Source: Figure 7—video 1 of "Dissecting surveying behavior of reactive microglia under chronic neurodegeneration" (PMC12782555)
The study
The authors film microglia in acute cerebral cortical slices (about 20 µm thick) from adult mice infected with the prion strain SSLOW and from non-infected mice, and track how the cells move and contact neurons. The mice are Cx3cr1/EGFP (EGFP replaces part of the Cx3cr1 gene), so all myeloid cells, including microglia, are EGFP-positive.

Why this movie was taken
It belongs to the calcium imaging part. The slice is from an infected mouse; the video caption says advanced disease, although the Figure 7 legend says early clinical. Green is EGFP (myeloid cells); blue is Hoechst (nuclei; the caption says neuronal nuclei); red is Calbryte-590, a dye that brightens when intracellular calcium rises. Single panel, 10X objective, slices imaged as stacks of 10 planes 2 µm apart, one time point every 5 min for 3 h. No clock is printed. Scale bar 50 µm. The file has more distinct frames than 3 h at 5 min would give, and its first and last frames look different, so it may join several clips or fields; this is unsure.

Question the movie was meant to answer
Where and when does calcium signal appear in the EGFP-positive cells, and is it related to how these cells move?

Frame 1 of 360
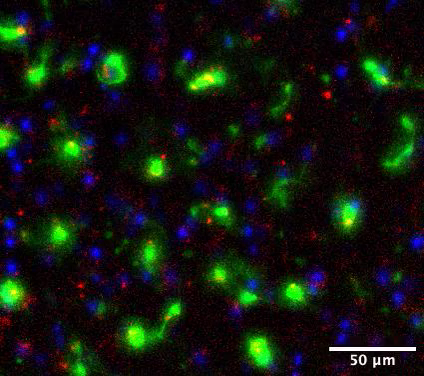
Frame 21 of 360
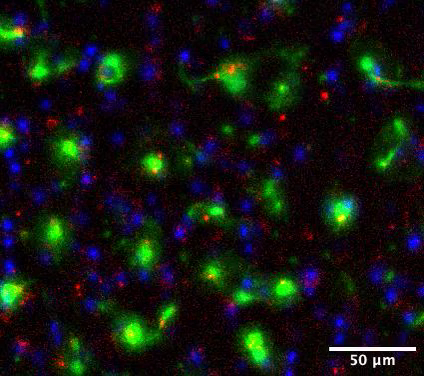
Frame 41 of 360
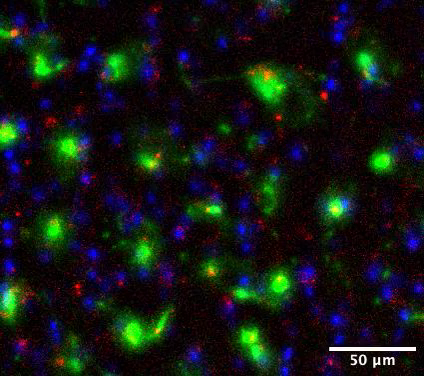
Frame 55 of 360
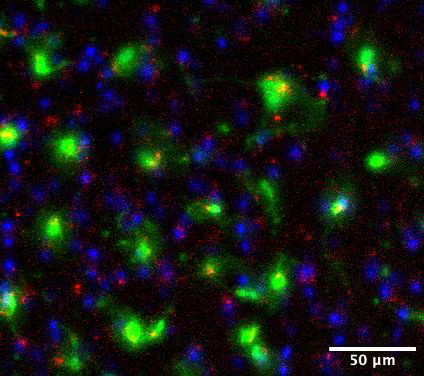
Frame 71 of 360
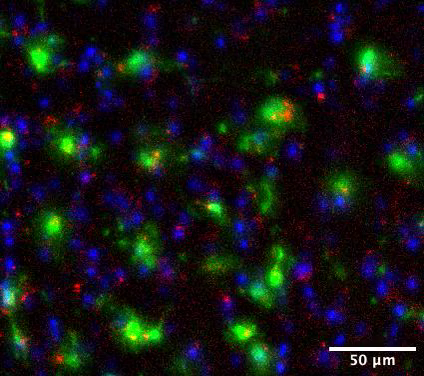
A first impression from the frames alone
A dim, Calbryte-poor cell relocates and then settles into a branched, surveying form. Seen, if the piecewise track in the earlier notes is one cell: a faint slender body reshapes, a small body appears beside it (about 121-131), stretches into a curved strip (151-153), compacts (171), then stays near one site for the rest of the movie and extends fine branches that look most elaborate at 322-353. Net shift is roughly 35 µm by eye. Little Calbryte is seen at any stage. Inference: locomotion and branched surveillance could be interchangeable states of one reactive cell within 3 h, rather than separate populations. Alternatively, low EGFP marks a distinct myeloid subset.

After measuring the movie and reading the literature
One dim cell moves, then settles and branches
In a slice of prion-infected mouse brain, one faint immune cell sat almost still, moved about 55 µm in half an hour, then stayed put and grew branches, a stop-and-go behaviour that the source paper already describes.

What could not be tested comes first. Neither faster imaging nor separate z-planes exist for this file, so identity across the 5-min gaps is inferred. No marker or neuron contact was measured, so 'surveying' is untested. The count is one cell and one relocation; other cells here were not scored.

Healthy microglia hold their place and survey with fine branches; in prion-infected slices many crawl. The first reader thought one faint cell did both, and it probably did.

The movie is one continuous 3-h recording of 36 images, each shown ten times. The slice deforms by over 20 µm at the lower right. Against nearby nuclei, the cell's net shift is 57-60 µm, not 35; whole-pixel correction leaves an error of several µm.

For an hour the cell changes shape but shifts only about 11 µm. A side knob appears, swells while joined to the old body, and 5 min later the old body is gone and the knob is the cell. It stretches into a strip and rounds up 55 µm away within 30 min. For 90 min it then shifts 7-8 µm and is branched, solidity about 0.61 against 0.82 at first.

Several measurements cut against a clean story. Integrated EGFP falls 40% between tp13 and tp15. Solidity is already falling before the arrest, as any bent strip would make it. Until about 140 min one arm is continuous with a departing neighbour. Branching is still there after that neighbour leaves.

Calbryte averages background level, against 10-29 in a bright mobile cell. Yet it rises over three time points as the move begins, and one of 36 exceeds the range from EGFP-free tissue. A quarter of dim bodies read as low or lower. 'Calbryte-poor' holds as an average only; I drop 'no signal while moving'.

So crawling and branching in one cell is supported here in one direction. In Fig 4-video 4, 2 of 2 main cells change between elongated, compact and branched forms by eye, though my automated measure found no trend. That is 1 of 5 movies opened. Control cells look ramified and still.

The behaviour is in the source paper: text on process extension and soma translocation, Fig 4a with a mover that ends branched, and a Discussion saying that mobility classes may be transient stages. Fig 6 averages shape over 3 h, so within-cell switching is shown but not quantified. A low-calcium mover is already within Fig 7a, and aged microglia show calcium bursts irrespective of migration. What is left is one more measured example.

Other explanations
1. Two cells, one leaving and another entering focus. For: 5-min interval, projection, EGFP fall tp13-15. Against: bulb-to-body chain tp12-15, strip thickening to the compact body tp16-18, no leftover at the old site. About 0.13. The deciding test (faster imaging or z-planes) cannot be run on this file.

2. The branched object is a remnant or process of the bright cell above. For: beaded bridge from tp18, dim, no Hoechst above background. Against: the strip is there at tp16 before the bridge; the object persists after that cell leaves. Hoechst is a weak test, because many EGFP bodies also show none. About 0.07 for the whole object; likely for the upper-left arm at tp18-29.

3. Tissue drift. Refuted as the cause of the relocation: correction raises it from 40 to 57-60 µm.

4. Settling is slice decline. The paper reports activity falling after 3-4 h. Against: arrest is at 85 min of imaging and at least two neighbours still move afterwards. Unlikely, not excluded.

5. Low EGFP marks a distinct subset. Not testable without markers; the peak reaches 255 at tp9 and tp14, so the cell is not constantly dim.

6. Calbryte low through loading, depth or focus, not low calcium. Plausible: red and green correlate across bodies (rho 0.37).

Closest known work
Nearest: PMC12782555 (source, opened). Same: process extension, soma translocation, pausing, branched end form, and the 'transient stages' suggestion. Left as new: only a drift-corrected track and shape measure of one more cell.
PMC13365027 (opened at passages; same group): mobile microglia in aged mice, calcium bursts in all clusters irrespective of migration; cells stay mostly ramified.
PMC8341987 (opened at passages): newly born microglia after depletion quickly become ramified; different setting.
PMC7982483 (opened at passages): live-imaging review; cites Stence 2001, which I did not open.
PMC12157537 (not opened): preprint of the source.

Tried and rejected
Whole-field phase correlation: cumulative and direct drift disagreed because the slice deforms; replaced by local Hoechst chaining, one window of which (60,330) was poor (NCC 0.71). Skeleton end counts were noisy (early 5-9, late 7-13). Nearest-body solidity in Fig 4-video 4 gave 0.46-0.9 with no trend, so that repeat rests on viewing. Hoechst as a nucleus test failed. The bright-cell control lost its track after tp32. My first version said there was no Calbryte during the move; withdrawn because of tp13-15. Its repeat count of 2 of 5 is narrowed to 1 of 5. Not run: switching score for the other cells of this movie and for Fig 7-videos 2 and 3.

